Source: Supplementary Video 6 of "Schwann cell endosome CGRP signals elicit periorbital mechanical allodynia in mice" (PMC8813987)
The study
The authors use cultured human Schwann cells and mice to ask where in the cell the CGRP receptor (CLR/RAMP1) signals and whether this matters for facial pain. They also test pH-responsive polymer nanoparticles (DIPMA) as carriers for a receptor antagonist.

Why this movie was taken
It is part of the nanoparticle tests. Live primary human Schwann cells express EEA1-GFP, an early endosome marker (cyan, labelled "Endosomes"). They were pre-incubated with DIPMA nanoparticles carrying the dye Cy5 (yellow; no antagonist), then given fluorescent CGRP (TAMRA-CGRP, red; 1 µM on the frames, 100 nM in the figure legend). Left panel: TAMRA-CGRP alone. Right panel: all three channels merged. Confocal imaging; the methods give one image every 15 s. The printed clock runs from -01:30 to 23:00 min; time zero is presumably CGRP addition. White outlines in later frames are annotations. Scale bar 20 µm.

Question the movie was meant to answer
Where are the nanoparticles and the labelled CGRP relative to early endosomes, and does this change over time?

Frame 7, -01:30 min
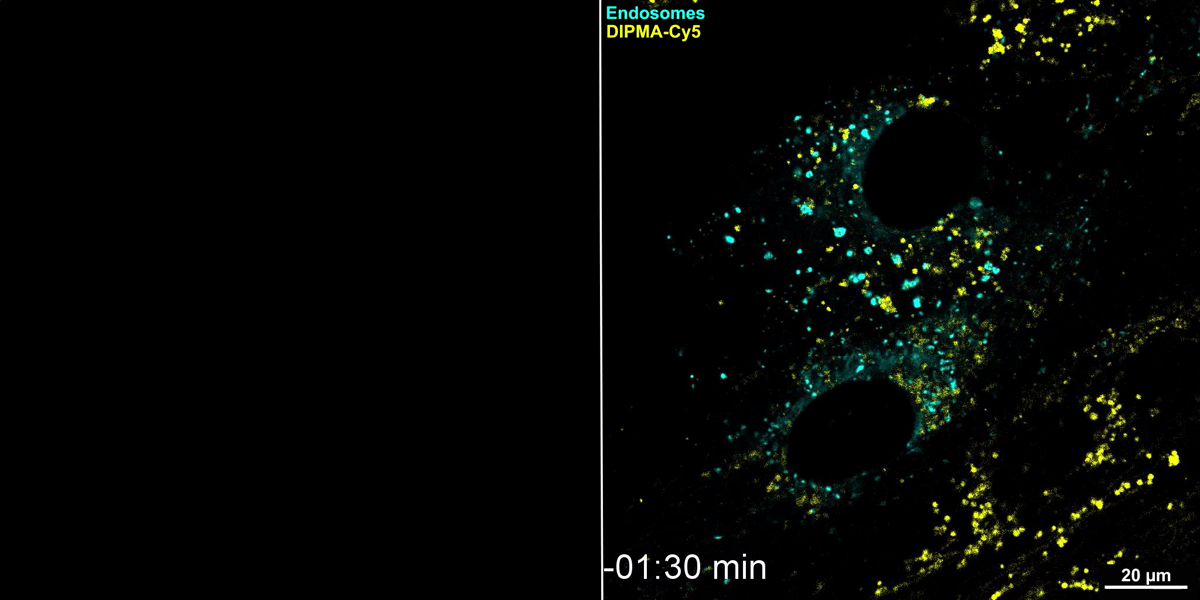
Schwann cells, the glia that ensheathe peripheral axons, can detect CGRP, a peptide released by pain-sensing neurons, through the CLR/RAMP1 receptor. In other work, CGRP binding raises cAMP through Gs, and the occupied receptor is then taken up by clathrin- and dynamin-dependent endocytosis into early endosomes, where it may keep signalling. EEA1 sits on those endosomes, binding Rab5 and PI3P and helping them tether and fuse. DIPMA particles are built to come apart as endosomes acidify, so a drug they carry could be released near internalised receptor. The experiment asks whether peptide and carrier reach the same compartment.

The cells are now at baseline, with no TAMRA-CGRP signal. Two cells clearly express EEA1-GFP, which marks many separate endosomes around the nuclei and out toward the periphery; the faint haze excluded from the nuclei is probably cytosolic EEA1. DIPMA-Cy5 is already abundant in puncta and clusters, many deep beside the nuclei, so much of it has probably been internalised. Neighbours with little or no EEA1-GFP carry it too, so uptake does not depend on the marker. Most particle puncta lie apart from EEA1 endosomes, though some touch or partly overlap them. Much of the cargo may have moved on to late endosomes or lysosomes, but Cy5 cannot show whether particles remain intact.

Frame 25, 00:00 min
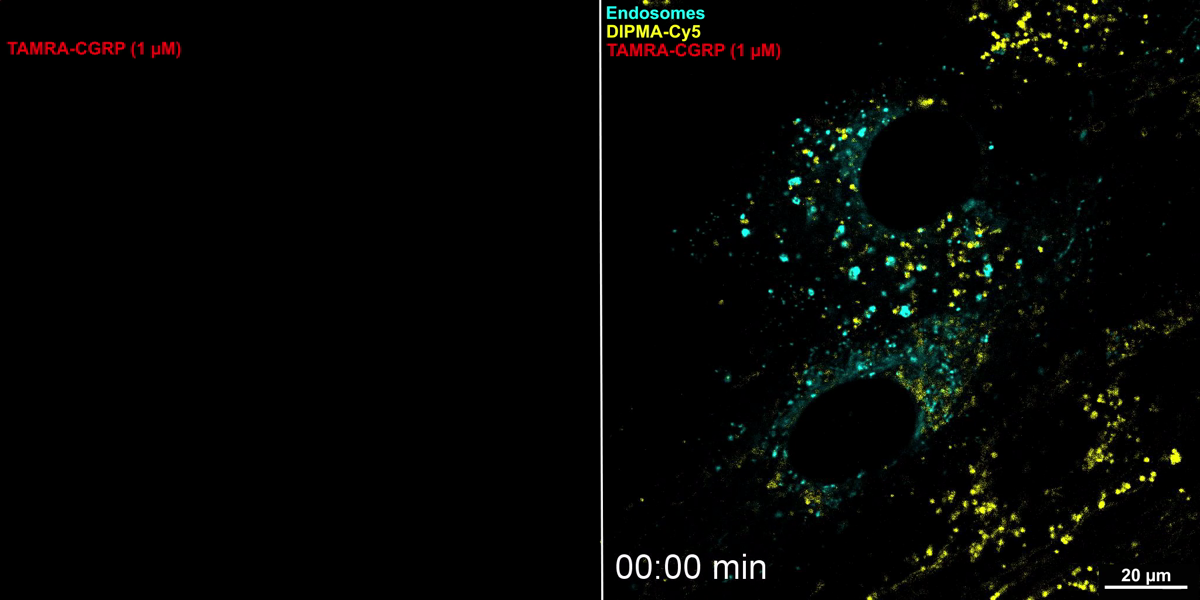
The Schwann cells' endosomal system is busy before any peptide is detected. Over 90 s, EEA1 endosomes in the upper cell shift, approach one another and regroup within 15 s steps, while both cells keep their overall layout. This probably reflects motor-driven transport along microtubules, with tethering and perhaps fusion, though vesicles also drift in and out of the optical section. Some larger endosomes look hollow, as expected for EEA1 on the limiting membrane; EEA1-GFP overexpression may have enlarged them.

The DIPMA carriers move too: a compact cluster between the two nuclei loosens into separate puncta within about a minute and thins out, so they probably sit in mobile vesicles. Carriers come up beside EEA1 endosomes, but most remain distinct, with no clear lasting gain in overlap.

TAMRA-CGRP is now labelled as present, yet neither membrane nor vesicles show signal, so binding and uptake are not yet detectable. The motion so far is therefore a baseline, not a response to CGRP.

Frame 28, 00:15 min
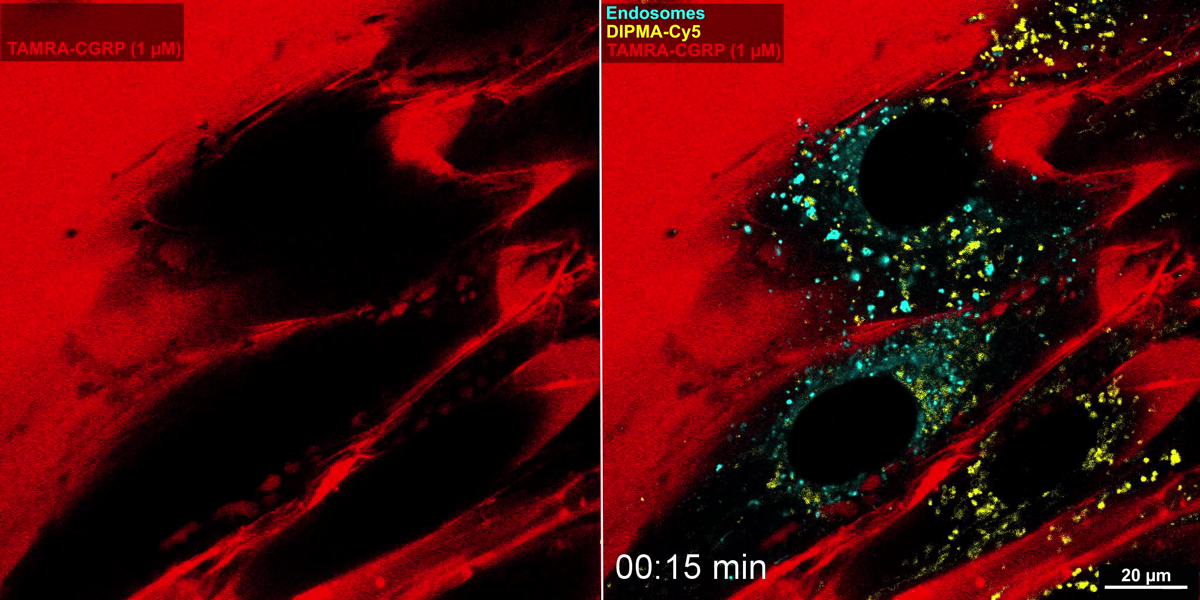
TAMRA-CGRP has reached the Schwann cells within one 15 s step, filling the medium but not the cells. Their interiors, nuclei included, stay dark, as expected for a peptide that cannot cross an intact plasma membrane and must be taken up by endocytosis. Intermediate signal at the upper cell's flattened margin probably comes from medium above or below a thin lamella in the same optical section.

Some cell borders and narrow gaps between cells look brighter than the open medium, so peptide may already be collecting on membranes. This could be receptor binding, nonspecific adsorption or several membranes overlapping, and the free peptide hides weaker binding. Rounded patches several micrometres wide along cell margins are probably medium-filled pockets or folds, being large and early for endosomes.

EEA1 endosomes keep their overall layout and show no clear peptide signal. Most DIPMA carriers lie inside the peptide-excluding silhouettes, including those of cells without evident EEA1-GFP, which strengthens the case that they were internalised beforehand.

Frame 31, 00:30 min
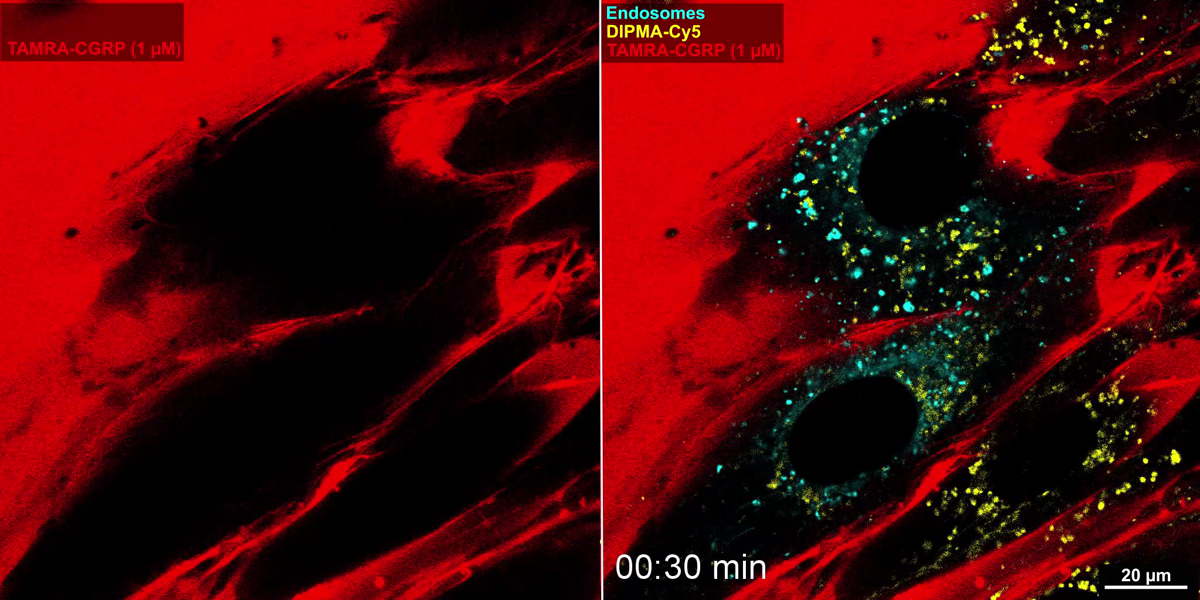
The Schwann cells are still excluding the peptide 30 s after the presumed addition: cytoplasm and nuclei stay dark, and no EEA1 endosome carries clear TAMRA-CGRP signal. The medium has become somewhat brighter and more even, so the peptide is probably still mixing in.

The clearest change is at the cell margins, where the rounded patches beside the lower cell and between the two EEA1-GFP cells have vanished within 15 s. Nothing punctate appears inside to replace them, which argues against endosomes carrying peptide inward and favours medium-filled folds or spaces under the cells. These may have flattened or closed after the fluid addition, but a small focus shift could also remove them, and would fit the sharper edge of the upper cell's lamella.

Cell borders remain bright, so surface binding is possible but still masked by free peptide. DIPMA carriers and EEA1 endosomes shift locally, as at baseline, with no clear gain in overlap.

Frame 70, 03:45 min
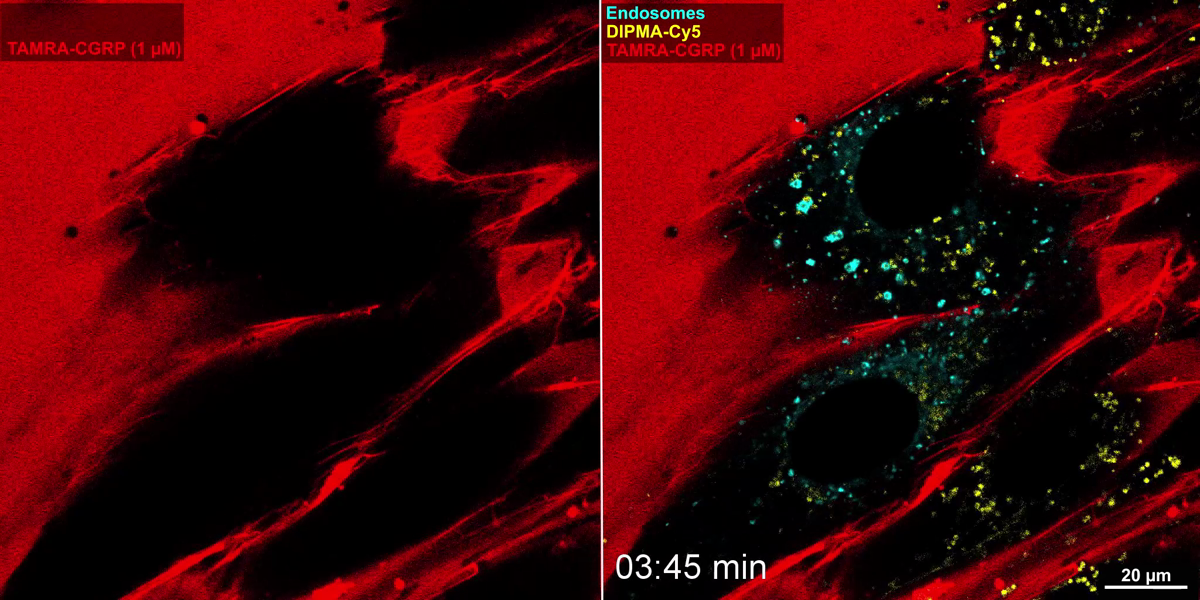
The Schwann cells appear to be holding peptide at their surfaces. As TAMRA-CGRP signal in the open medium gradually fades, thin cell borders and fibre-like processes stay bright and stand out more clearly, which strengthens the case for surface association. Receptor binding and nonspecific adsorption remain possible, and bleaching or mixing could explain the fading. Faint specks along the upper cell's thin margin could be early uptake, but deeper cytoplasm stays dark and no EEA1 endosome clearly contains peptide. A bright body about 3 µm wide, present at that margin from 01:00, is too large for a typical endosome and is probably a bleb or peptide-coated debris.

In the upper cell, EEA1 endosomes gather into fewer, larger clusters, some hollow, mostly after 01:30. This fits tethering and perhaps fusion, but similar regrouping preceded the peptide. DIPMA-Cy5 falls by roughly half in all the cells together. A loss shared so evenly is mostly bleaching, with some focus drift, and should not be read as carriers coming apart or being cleared. Carriers touch some EEA1 clusters without clear mixing.

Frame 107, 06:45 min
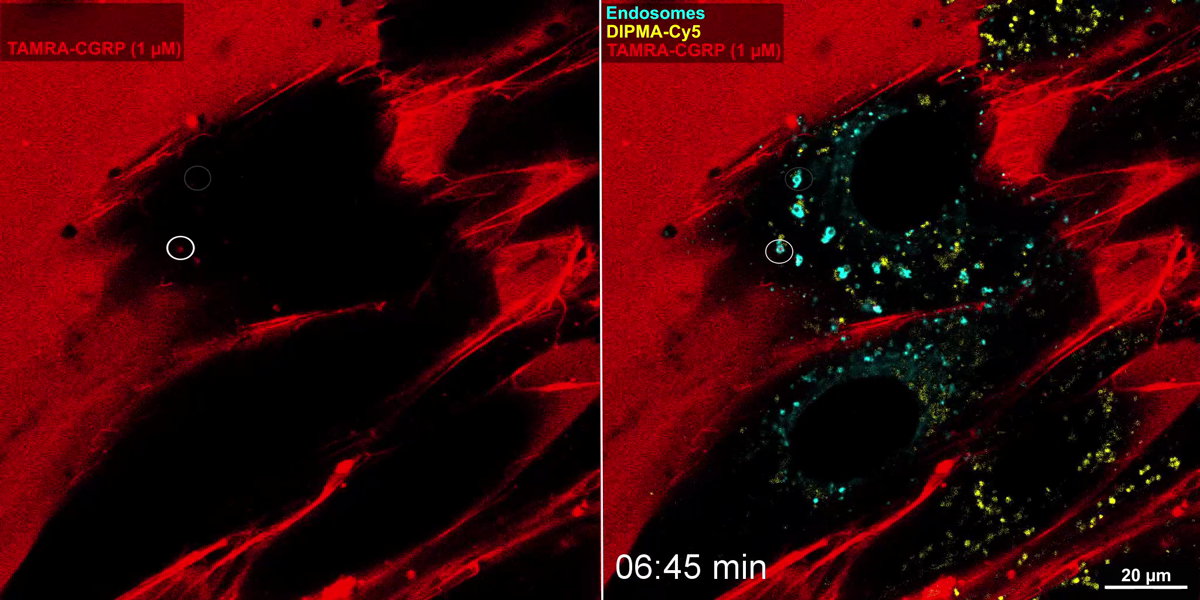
The upper Schwann cell now appears to be delivering its first detectable peptide to early endosomes. By about 06:15 a faint TAMRA-CGRP punctum lies with an EEA1 endosome just inside the thin margin, and it is clear within the authors' outline at 06:45. An unmarked neighbouring EEA1 endosome carries a second punctum from about 06:00. Roughly one in six of this cell's EEA1 endosomes now has peptide, about three times what chance would give. Peripheral early endosomes are where newly internalised cargo would be expected first, and minutes fit receptor-mediated endocytosis. In companion movies, cells treated with PitStop2, Dyngo4a or sucrose form almost no such puncta, which favours clathrin- and dynamin-dependent entry over fluid-phase uptake, although no receptor block is shown here. The large hollow endosome nearer the nucleus, faintly outlined, shows no convincing peptide yet, and the lower EEA1-GFP cell shows none.

The upper cell's EEA1 endosomes remain in large, often ring-shaped clusters that keep shifting. DIPMA carriers sit against the outlined endosome at 06:45, but contact does not show a shared lumen. Most carriers remain separate.

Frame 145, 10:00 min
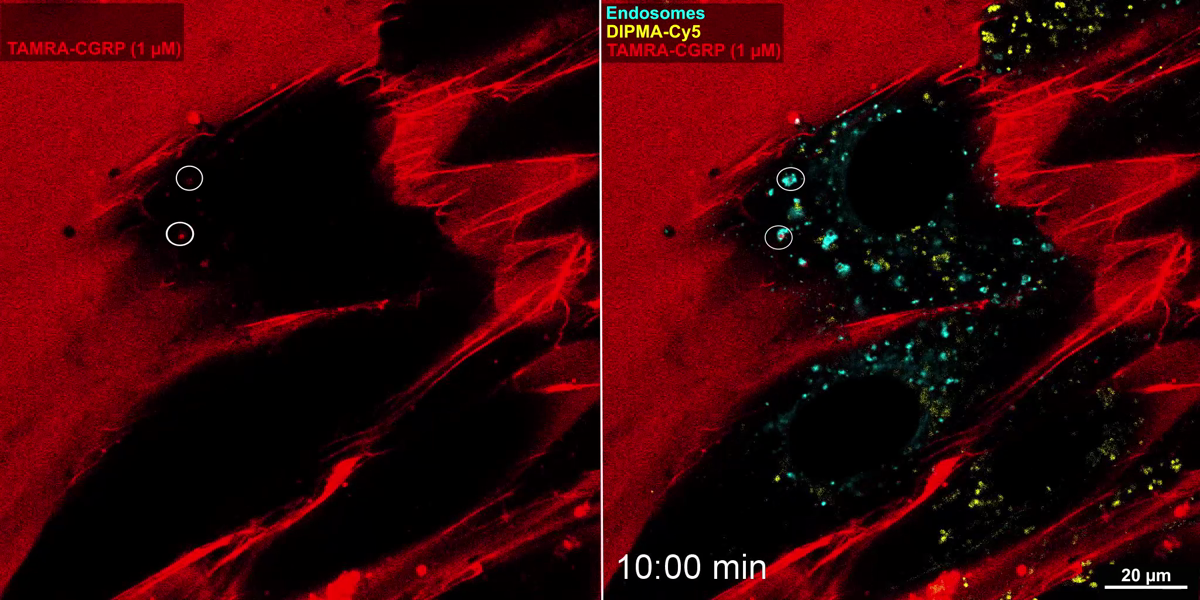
The upper Schwann cell is still accumulating peptide in peripheral early endosomes: about a quarter of its EEA1 endosomes now carry it, against 5–8% expected by chance. The TAMRA-CGRP punctum in the lower outline moves 3–4 µm along the margin with its endosome by 08:15, then nearly stops and brightens against or within EEA1 signal. The large endosome in the upper outline, negative earlier, gains a faint peptide spot from about 07:00. At 08:30–09:45 the spot sits inside its EEA1 ring, as expected for cargo in the lumen, perhaps delivered by vesicle fusion. The unmarked neighbour keeps its peptide. A few specks also appear inside a cell without evident EEA1-GFP, so uptake is probably not caused by the marker.

DIPMA carriers neighbour some of these endosomes, but most stay separate, with no lasting gain in overlap.

The same cell's opposite margin gives way, fastest after about 08:30: the peptide-filled space facing its neighbours grows by roughly a third, while peptide-lined strands persist, resembling retraction fibres. Because the cell's other edge holds its outline, local actomyosin-driven retraction or lifting of a thin lamella is likelier than focus drift; a link to CGRP cannot be inferred.

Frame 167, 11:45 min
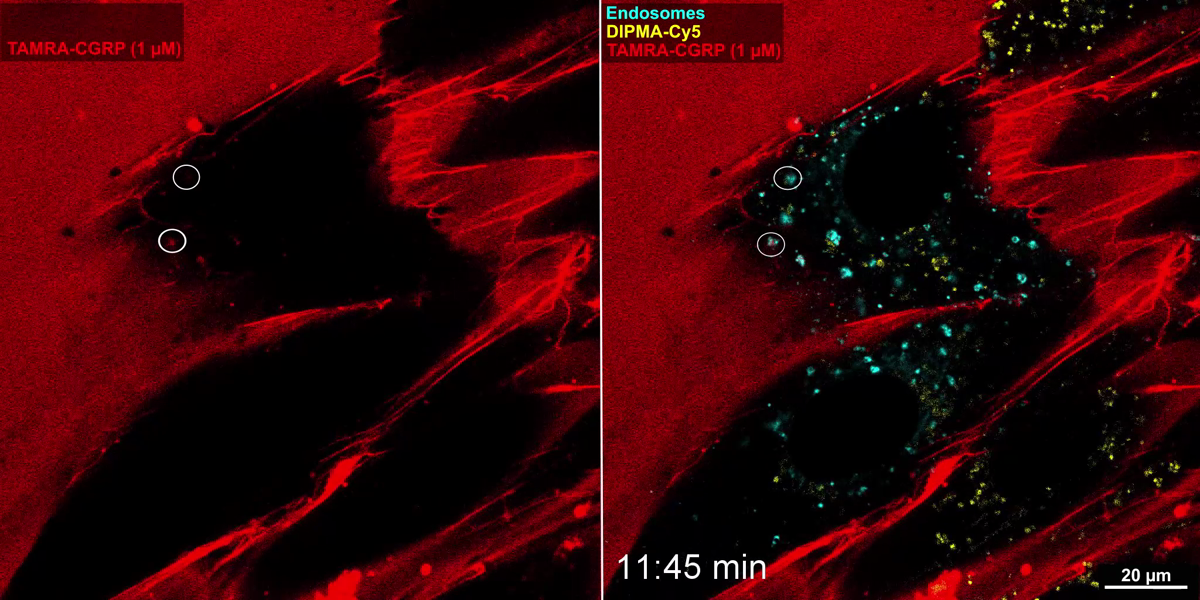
The upper Schwann cell keeps its internalised peptide in mobile, EEA1-positive compartments. The TAMRA-CGRP punctum in the lower outline travels with its endosome about 2 µm back toward the thin margin and remains against or within the EEA1 signal throughout. This shared movement is stronger evidence than a single overlap that the peptide is inside, or attached to, that endosome. The endosome has now moved both ways along and toward the margin, as short bidirectional runs on microtubules would produce, so there is no sign yet of steady delivery toward the nucleus. The unmarked neighbouring EEA1 endosome also keeps a bright peptide punctum while staying nearly in place.

The upper outlined endosome changes from a distinct ring to a smaller, fluctuating cluster, and its peptide spot fades to less than half its earlier strength. Its EEA1 signal falls as well, so remodelling or movement out of the optical section is likelier than rapid degradation.

DIPMA carriers cluster beside EEA1 endosomes between the two outlines, but remain largely distinct from the peptide. The cell's opposite margin gives a little more ground until about 10:15 and then largely holds, so its retraction has slowed or paused.

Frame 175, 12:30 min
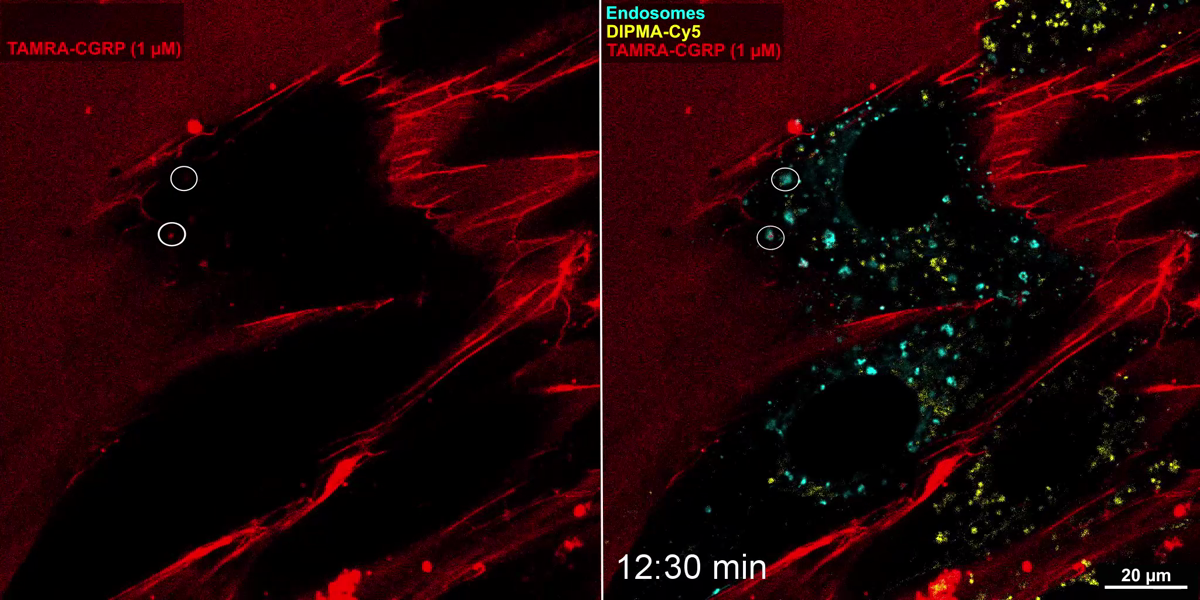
The peptide in the upper Schwann cell now appears to be shut off from the medium. Open-medium TAMRA-CGRP falls from 12:00 and is far dimmer by 12:30, yet the punctum in the lower outline and the one in the unmarked neighbouring EEA1 endosome both persist and now outshine their surroundings. Pockets open to the medium should have dimmed too, so this favours sealed endosomes, though a surface-bound aggregate would also resist. It does not by itself separate receptor-mediated from fluid-phase uptake, since trapped fluid would remain.

The selective loss suggests that free peptide is being washed away. No wash is marked, but companion movies without carriers lose medium signal at similar times, so it probably belongs to the procedure. Bleaching alone would also dim fixed structures. Cell borders, retraction strands and the marginal body stay bright, so they hold bound peptide, specifically or not. Haze between the upper cell and its neighbours falls less, probably through slow exchange or adsorption.

The endosome makes only short movements, and the upper outline keeps only a very faint spot. DIPMA carriers brighten in all the cells at once as the medium falls, so this is a focus change rather than new uptake; they remain largely separate from EEA1.

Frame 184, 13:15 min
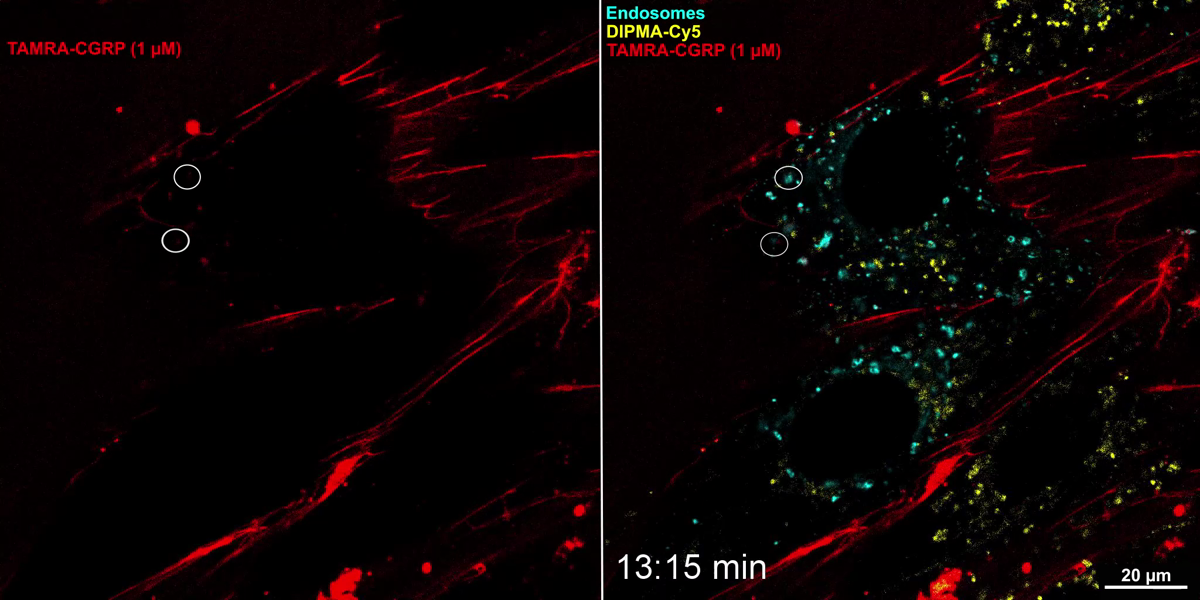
The Schwann cells now keep peptide mainly where it is bound or enclosed, while the free pool almost disappears. TAMRA-CGRP in the open medium falls stepwise to near black by 13:15, but cell borders, retraction strands and the marginal body stay bright, which fits washout far better than bleaching. The haze between the upper cell and its neighbours fades later, so most of it was probably free peptide exchanging slowly from a confined space rather than adsorbed peptide.

In the upper cell, the peptide in the lower outline is still visible at 12:45, weakens by 13:00 and is barely detectable at 13:15. Its EEA1 signal fades in step, so the endosome has probably left the optical section; EEA1 loss during maturation together with peptide loss is less likely. The unmarked neighbour keeps its peptide almost undimmed, which strengthens the case for a closed compartment.

With the medium dark, about a third of the upper cell's EEA1 endosomes show peptide, against about one in twenty by chance. The lower cell's endosomes still show almost none. DIPMA carriers remain largely separate.

